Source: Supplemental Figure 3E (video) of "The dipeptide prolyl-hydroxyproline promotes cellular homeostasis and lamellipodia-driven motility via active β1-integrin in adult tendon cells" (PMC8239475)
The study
The authors treat cultured mouse tendon cells with Pro-Hyp and test its effects on proliferation, differentiation, matrix production, signalling and migration.

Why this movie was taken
It is part of the time-lapse imaging of adult tenocytes, a cell line established from Achilles tendons of 10-to-12-week-old mice (Scx-flox, ScxGFP, p53- or p21-null background; the text does not make clear which for this line). Cells were cultured for 4 h without peptide, then 11 h with Pro-Hyp. The label reads "Untreated" in the first frame and "Pro-Hyp 500µg/ml" in the last; the change is expected at about 04:00. Single panel, greyscale transmitted light, no fluorescent marker shown. Zeiss LSM 710, 10× objective, 37 °C, 5% CO2, one image every 10 min for 15 h; printed clock (hours:minutes) 00:00 to 15:00. Movie frames may be repeated. Scale bar 100 µm.

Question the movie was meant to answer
Do the shape and movement of an adult tenocyte differ before and after Pro-Hyp is added, and if so, how and when?

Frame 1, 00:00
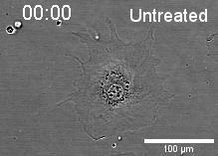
A single adult tenocyte, the fibroblast-like cell that builds and maintains tendon collagen, is lying spread and flat on the dish, away from the aligned collagen and lengthwise tension that keep it slender in tendon. Such cells generally move by pushing out actin-rich lamellae, gripping the substrate through integrin adhesions, and pulling the rear forward with actomyosin. The experiment asks whether Pro-Hyp, a dipeptide released when collagen is broken down, changes this cycle. In other fibroblasts it has been reported to affect growth and migration, so it could act as a signal of matrix turnover. The first four hours serve as the cell's own baseline.

At present the cell is well attached and has no obvious front or rear. Its thin lamella reaches roughly 150 µm or more across and tapers into several processes pointing in different directions. The edges between them curve inward, as expected of a contractile cortex held at separate adhesions, although adhesions and actin are not labelled here. Refractile granules, probably vesicles, lysosomes or lipid droplets, crowd around the central nuclear region, leaving the periphery nearly clear. The multipolar shape suggests competing protrusions and little net travel, but one frame cannot show movement.

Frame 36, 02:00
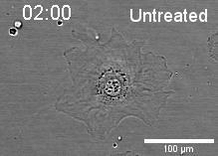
The untreated tenocyte is remodelling its margin on all sides without committing to a front. In the first hour its slender upper processes shorten while broad lamella fills in along the flanks, so the cell turns from spindly-armed to a more continuous, scalloped sheet about 170 µm across. Later the lower margin gives way. Between 01:40 and 02:00 it bows inward into a smooth arc slung between two points that hold, about 20 µm inside its position at the start. That shape fits adhesion loss followed by actomyosin pulling the free edge taut between surviving anchors.

The nucleus drifts only about 8 µm, away from that edge, which suggests that opposing tractions nearly cancel. Baseline behaviour is therefore active edge turnover with little travel.

The dark bodies at the cell centre lie inside a clear, round nucleus about 23 µm across and are probably nucleoli; the ring around them is likely cytoplasmic granules.

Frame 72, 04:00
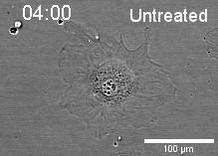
The untreated tenocyte repairs one retracted edge while giving up another, so protrusion and contraction are trading places around the cell instead of building a front. New lamella, probably driven by actin polymerisation, fills most of the lower arc by 02:40 and ends roughly 15 µm beyond the arc's deepest point. Between about 03:00 and 03:40 the upper margin opposite withdraws into a new concave arc hung between two processes, the same sign of edge release and tension seen earlier. The upper left flank meanwhile rounds outward by 10-15 µm.

The nucleus moves only about 5 µm, so these shifts still largely cancel. Around it, the tight granule ring loosens from roughly 45 to 60 µm across and granules fill much of the clear gap, perhaps through organelle transport along microtubules or flattening of the cell centre.

The cell is still labelled untreated, so such arcs alone cannot later be credited to Pro-Hyp; a response would need sustained polarity or nuclear travel. The central dark bodies could equally be chromocentres, which are prominent in mouse nuclei.

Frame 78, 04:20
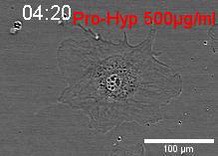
The tenocyte has just met Pro-Hyp, and so far it carries on with its multipolar baseline behaviour. Its nucleus appears to jump about 8 µm, but neighbouring cells and many small specks on the dish shift by a similar amount in the same direction. This is the dish moving, probably during peptide addition, and the focus is briefly lost at 04:10. Relative to the substrate, the nucleus has barely moved.

With that shift discounted, lamella advances modestly on opposite flanks, by about 4 µm on the right, where a pointed corner becomes a rounded lobe, and 5-7 µm on the left. The concave arc between the upper processes persists, which fits anchors that are still holding under tension. Such opposed spreading gives no direction for travel.

Twenty minutes is enough for receptor or integrin signalling to alter actin, but fresh medium, flow or a temperature change could also stir the edges. No specific Pro-Hyp effect can be claimed yet.

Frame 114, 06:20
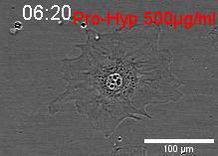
Two hours into Pro-Hyp, the tenocyte is turning its margin over vigorously, and its nucleus briefly follows one side before coming back. By 05:20 the nucleus has moved about 6 µm toward the upper left lobe, as the right lobe breaks into pointed processes. It returns almost fully by 06:20, while the upper left lobe collapses into a deep arc between 05:40 and 06:20. The balance of traction across the cell probably tipped left and then back.

Elsewhere, new lamella fills the long-standing upper arc by about 05:40, ending roughly 15 µm beyond its old deepest point, and spreads into the upper right flank. A notch opens in the lower right margin by 04:50, rounds into a deep bay by 05:20, partly refills at 05:40 and reopens by 06:20. A smooth arc forms just below it by about 05:00. The lower left process lengthens by roughly 20 µm.

The result is a more star-shaped cell, with lines converging on the nucleus that may be contractile actin bundles or membrane folds. This suggests strong contraction between scattered adhesions. The spikier outline could be an early Pro-Hyp response, but similar arcs and processes formed untreated, so baseline fluctuation remains possible. Polarity has not lasted.

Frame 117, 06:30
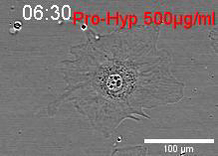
The tenocyte quickly refills edges it had just given up, so the star shape was at least partly transient. In ten minutes, lamella advances about 15 µm into the deep upper left arc, leaving a shallower, scalloped edge. On the right, the gap between two pointed processes fills to form a smooth, rounded lobe. A rate near 1.5 µm/min fits actin-driven protrusion, probably Rac- and Arp2/3-dependent as in other fibroblasts, spreading between processes that stayed attached while the edge between them retracted.

Refilling is local: the lower right notch narrows but persists, as does the lower arc, suggesting that tension still holds those edges back. The lower left process keeps its length; the faint streak ahead of its tip is a fixed background trace, not membrane.

The nucleus stays put within about 1 µm, so protrusion on opposite flanks again produces no travel. This rapid reversal weakens the spikier outline as a sign of a sustained Pro-Hyp response; faster re-spreading is possible, but one episode cannot separate it from baseline repair.

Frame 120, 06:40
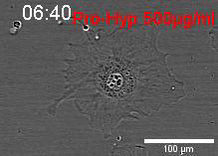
The tenocyte keeps trading protrusion for retraction around its margin, and the lower right notch, which had opened within the first hour of Pro-Hyp and reopened by 06:20, is now refilling. Lamella advances roughly 10 µm into it, leaving a jagged edge running from the right lobe toward the lower arc. Tension there has probably eased enough for actin-driven spreading to win. On the upper left, lamella fills between the small processes and the edge straightens into a finely serrated front, which suggests many closely spaced attachments.

The upper right flank does the opposite, withdrawing about 5-8 µm to a pointed corner. The lower left process now looks like a narrow stalk with a knobbed tip and a concave underside, as if contraction is thinning it behind an end that holds.

The nucleus moves no more than about 2 µm, close to the shift of specks on the dish. Two and a half hours into Pro-Hyp, edge turnover is brisk, but polarity and travel are still absent.

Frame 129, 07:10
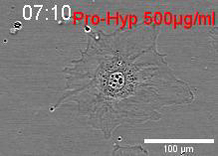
The tenocyte now shows its first hint of a front and rear, with protrusion on the right paired with withdrawal on the left. The right lobe advances steadily by about 13 µm in 30 minutes and narrows into a blunt point. Below it, lamella fills the lower right notch further, to an angular corner. Slow, sustained growth like this fits actin assembly anchored by fresh adhesions.

The upper left margin gives way: by 07:00 two arcs have deepened around a slender process, which then shortens by about 13 µm within ten minutes, as expected when a loaded adhesion lets go. The refilled, serrated front there was therefore only partly secure. The lower left process thins to a taut strand with its end still fixed; its new round, refractile tip may be a retraction bulb or stuck debris.

The nucleus follows by only about 2 µm, so travel has not begun. Three hours into Pro-Hyp, this could be emerging polarity, but its persistence is untested and similar local swings occurred untreated.

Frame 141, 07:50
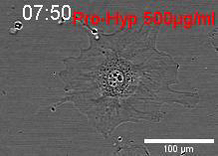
The tenocyte does not sustain the front-and-rear asymmetry hinted at earlier: it spreads again on the left while its right lobe becomes a narrow arm. The lobe's tip still gains about 8 µm, but between 07:30 and 07:40 its upper edge withdraws into a notch roughly 25 µm deep. Just above, the right flank bulges out by 10-15 µm. This fits adhesions holding the tip while actomyosin pulls in the less anchored edge beside it.

On the upper left, lamella refills much of the collapsed margin by 07:40, then settles into scallops; the uppermost arc, beside the upper process, stays open. A refractile bead on that process moves about 10 µm toward the cell body, perhaps carried by rearward actin flow or process shortening.

The nucleus shifts only 2-3 µm, away from the arm, so travel has not followed. Nearly four hours into Pro-Hyp, the cell remains multipolar. The lower left process's round tip vanishes and returns, making a stable retraction bulb less likely.

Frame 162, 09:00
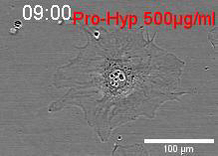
The tenocyte abandons its right arm and spreads again on the opposite flank, so the hinted right-hand front has failed. From 08:10 to 08:30 the arm thins to a stalk with a paddle-shaped end, as expected when a tip stays anchored while the edges behind it contract. By 08:50 the paddle is gone. A thin spike remains, probably a retraction fibre still stuck to the substrate, and the process below is absorbed into a ragged edge.

The left flank advances about 10 µm, mostly by 08:20, and the taut lower left strand broadens into a spatula without losing its tip. That attachment therefore served as a foothold for new lamella. Fine lines fanning from the upper right margin at 09:00 look like retraction fibres left by a withdrawing edge.

The nucleus moves only 2-3 µm, similar to specks on the dish. Nearly five hours into Pro-Hyp, the arm was a longer-lived protrusion but produced no travel, and a specific response remains unproven.

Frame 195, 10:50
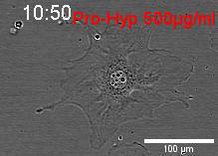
The tenocyte re-extends on the right while its left flank withdraws, but it lengthens instead of travelling. Its upper right flank grows into a broad lobe, reaching about 13 µm beyond the old corner, while the edge above sinks into a notch by 10:10. Below, a new arm forms by 09:50 over a smooth concave arc, so the earlier failure of the right-hand front was only temporary.

The left margin collapses by roughly 20-25 µm into scallops by 09:50, then partly refills. Meanwhile the lower left process narrows into a strand as its tip creeps outward by nearly 20 µm, and a blunt downward process extends by about 10 µm between two concave edges. Both tips probably renew adhesions as contractility draws in their sides.

A bright crescent appears at the lower right edge of the granule-rich centre from about 09:10, and another above right by 10:40. They probably mark folds or a step where the thicker centre meets thin lamella.

The nucleus shifts only about 2 µm, so opposing pulls probably still balance. Nearly seven hours into Pro-Hyp, the cell is longer and more star-shaped, but a similar shape at 06:20 proved transient.

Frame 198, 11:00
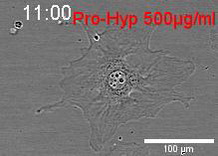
The tenocyte keeps its long, star-shaped outline and adjusts it only in small steps, so the opposing pulls described at 10:50 still appear to hold. The left flank regains about 3-5 µm as a low bulge, while just above it the upper left arc sinks inward by a similar amount. A short new spur is left outside this arc, probably a retraction fibre where a small adhesion has not yet let go. The downward process widens slightly and gains about 5 µm, showing that protrusion is still spread over several directions. The right lobe and the lower left strand hold their tips nearly in place.

Lines radiating from the nucleus, especially toward the downward process, are clearer. They could be actin bundles or folds under tension, but a small focus change could also reveal them and fade the granule ring.

The nucleus moves no more than about 2 µm. Seven hours into Pro-Hyp, the cell still shows no net travel.

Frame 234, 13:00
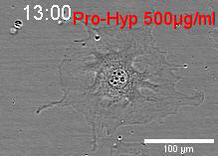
The tenocyte swaps which processes it supports but stays centred, so nine hours into Pro-Hyp it is still reshaping without travelling. Lamella fills the upper left arc, mostly by 11:20, advancing roughly 20 µm to a smooth, rounded edge. On the right, the upper lobe collapses: its upper edge is notched by 11:20, and by 12:20 only a beaded strand remains, which then shortens by about 7-9 µm. The arm below fills its concave underside and pushes its blunt tip about 15 µm outward. Protrusion therefore shifts between neighbouring processes, probably as adhesions and actin assembly stabilise one and contraction empties the other.

The downward process narrows from about 12:00 and thins to faint strands by 13:00, probably retraction fibres. The lower left tip holds.

The bright crescents beside the nucleus multiply into curved folds on several sides. The one above right persists through the interval and nearly closes into a loop by 12:50. They probably lie where a contracting, thicker centre meets thin lamella, though focus contributes.

The nucleus shifts only 2-3 µm. The lobe was transient, but the long shape was not: the cell spans about 240 µm tip to tip, against 225 µm at 10:50, because the lower arm has taken over.

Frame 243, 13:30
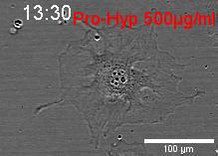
The tenocyte loses another of its right-hand arms, and for the same apparent reason as before: the far end stays gripped while contraction empties the stretch behind it. The blunt tip shrinks by 13:10, crumples by 13:20, and by 13:30 is a knotted strand whose end has barely moved, so the arm that replaced the upper lobe has itself failed. Just above, lamella advances roughly 10 µm between the upper right flank and the remaining strand there.

On the upper left, the margin rounds outward by 13:20, then withdraws about 8 µm into steps. The lower left strand straightens with its tip held, which suggests a pull along it.

The curved folds beside the nucleus keep changing shape: the loop above right closes by 13:10, then shrinks back to an arc by 13:30, and another arc lies to the left. A fold has occupied the upper right site for over two hours. Circular dorsal ruffles usually vanish within 5-30 minutes (PMC11507850), so a shifting boundary between thick centre and thin lamella is likelier than one lasting ruffle, though repeated ruffling is possible. The nucleus stays within about 1-2 µm: turnover continues without travel.

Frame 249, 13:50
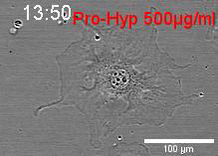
The tenocyte re-spreads along several edges at once, while the failed right-hand arm shrinks further. On the upper left, lamella fills the steps by up to about 10 µm into a smooth, rounded edge by 13:40. By 13:50 that edge has sharpened to a corner with a shallow concave side, probably as tension returns between new anchors. The downward process rejoins its thin strands into a blunt-ended lobe, so some strands served as tracks for re-spreading. The lower right margin also bulges out by about 5 µm.

The knotted arm draws its end in by about 5 µm and rounds into a refractile bead, probably membrane recoiling as its grip weakens, though stuck debris could look similar.

Left of the nucleus, an arc present since about 13:00 curls over 20 minutes into a ring about 17 µm wide, while the right-hand loop breaks up. In other fibroblasts, dorsal ruffles can close like this before macropinocytosis, but this fold has already lasted about 50 minutes and uptake is not visible, so a fold at the thickness boundary is at least as likely. The nucleus shifts only 1-2 µm, close to the specks' drift, so there is still no travel.

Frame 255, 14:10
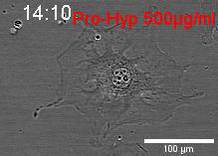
The tenocyte reclaims ground around its right-hand attachments, reversing the retraction reported at 13:50, yet it still has no dominant front. The knotted arm's bead stretches into the strand by 14:00 and is gone by 14:10, with the end about 4-5 µm farther out. The bead was therefore not a lasting recoil or detachment; membrane has probably redistributed along a strand that kept its grip. Just above, mostly after 14:00, lamella fills the corner below the upper strand by roughly 5-10 µm, leaving a smooth concave edge between the two footholds.

The upper left margin straightens between its anchors. The lower left strand thins and becomes beaded with its tip held, suggesting contraction along it, and the downward process fades again into narrow strands.

The ring left of the nucleus persists without clearly closing, so uptake remains unsupported; a new curved fold forms above the nucleus, though a focus change may sharpen it. The nucleus shifts only about 2 µm. Ten hours into Pro-Hyp, brisk remodelling still produces no travel.

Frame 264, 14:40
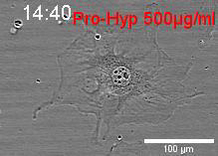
The tenocyte again consolidates some footholds while narrowing others, and it still chooses no front. On the right, lamella spreads between the two footholds noted at 14:10, moving roughly 5-10 µm toward the upper strand's tip while the lower strand's end holds. Below, the left side of the downward process draws in by about 10 µm, leaving two nearly parallel strands and a sharp corner with the lower left margin. Contraction between adhesions that still hold would explain this. The base of the lower left strand broadens as its dark beading fades, probably because lamella re-spreads along it; its tip stays fixed.

The curved fold left of the nucleus, a ring since 13:50, has now lasted about 100 minutes in all without shrinking. Circular dorsal ruffles usually vanish within 5-30 minutes (PMC11507850), although ones pinned at a boundary can persist longer (PMC5481797). A stable fold or thickness boundary is therefore the likelier reading.

The nucleus shifts only about 2 µm, toward the upper margin. More than ten hours into Pro-Hyp, remodelling remains local and travel absent.

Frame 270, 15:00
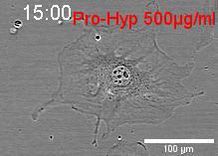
The tenocyte ends the recording by re-spreading along both flanks while staying centred. On the right, lamella makes a continuous edge reaching the upper foothold by 14:50, then fills along the lower strand, whose tip holds. By 15:00 a fine strand links the upper foothold to a thin edge about 40 µm away, probably a neighbour's lamella making contact, though the tenocyte's own process could look similar.

On the upper left, the corner rounds outward by a few micrometres. The lower left strand widens into a club, so that old attachment again supports spreading. The downward strand darkens and tightens, its tip creeping out by 5-7 µm.

The ring beside the nucleus opens into an arc, the form it had before 13:50. It changes shape without collapsing, which still fits a fold at the edge of the thick centre better than a single ruffle, although focus may contribute.

The nucleus stays within about 1 µm. After 11 hours in Pro-Hyp, this cell has made and lost several long arms but gained no lasting polarity or travel. Untreated turnover looked similar, so one cell cannot establish a specific response.

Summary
This tenocyte moves its edge by balancing lamella growth, probably actin-driven, against adhesions and contraction; none of these is labelled. Untreated (00:00-04:00), it released and refilled arcs around its margin while its nucleus drifted about 12 µm. After Pro-Hyp, brisk multipolar turnover continued. The nucleus swung about 6 µm toward the upper left lobe by 05:20 and returned as that lobe collapsed. The cell was star-shaped at 06:20, then partly refilled within ten minutes. Right-hand arms grew and failed, one by 09:00, an upper lobe by about 12:20 and another arm at 13:30, usually because the tip held while the stretch behind it emptied. From 14:10 lamella re-spread between surviving footholds.

Tip-to-tip width was about 170 µm until 04:00, then 195 at 06:20, 210 at 09:00 and 245 at 13:30 and 15:00. Most of this gain is thin, anchored arms; the continuous lamella between them reaches only about 180-190 µm. The nucleus ends only about 12 µm from its starting place on the dish, since its drift in Pro-Hyp largely undid its earlier sideways drift. The cell therefore reached farther without gaining a lasting front.

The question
The movie answers partly. Shape differs: the cell keeps its width while untreated, then becomes progressively wider in Pro-Hyp, with long, anchored arms. No abrupt change marks the addition; the 04:20 frame mainly shows dish movement of about 8 µm. Edge dynamics remain similar in kind, and the nucleus moves no faster: hourly steps average about 3.5 µm untreated and 3.2 µm from 05:00 to 15:00. Enhanced travel is therefore not seen in this cell.

A companion recording labelled untreated for all 15 h (Supplemental Figure 3B) also loses focus and shifts at 04:10. Its smaller, compact cell widens from about 80 to 110 µm, mostly after that, so widening alone does not require Pro-Hyp; time in culture or handling could contribute. That cell makes no long stalked arms, which leaves arm formation as the better candidate for a Pro-Hyp effect. Starting shape and neighbours differ too, and one cell of each kind cannot decide.

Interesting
1. The lower left process repeatedly narrows and broadens, yet over the dish its tip ends roughly 45 µm beyond its place at 04:20. It may be a renewable foothold that guides re-spreading. I am fairly confident of the pattern, not of the adhesion mechanism. Test with paxillin and LifeAct imaging, laser cutting of the strand, and matched vehicle-treated cells.

2. Curved folds appear beside the nucleus from about 09:10 and multiply by 13:00; one lasts as an arc or ring from 13:00 to the end. That is longer than the 5-30 minutes usual for circular dorsal ruffles (PMC11507850), so a thickness boundary is likelier; confidence is moderate because focus varies. Test with actin-membrane z-stacks and fluorescent dextran uptake, with and without Pro-Hyp.

3. The nucleus is large and appears to widen from about 23 to 28 µm, mostly after 10:20, and the cell does not divide in 15 h. The smaller untreated cell's nucleus also widens, from about 16 to 20 µm, so this is not specific to Pro-Hyp. Flattening with spreading, cell-cycle growth or polyploidy are possible. A p53-p21 senescence arrest is less likely in a p53- or p21-null line. This is speculative. Test by DNA content, EdU, chromocentre and nucleolar staining, and nuclear z-stacks, then compare speeds with smaller cells.

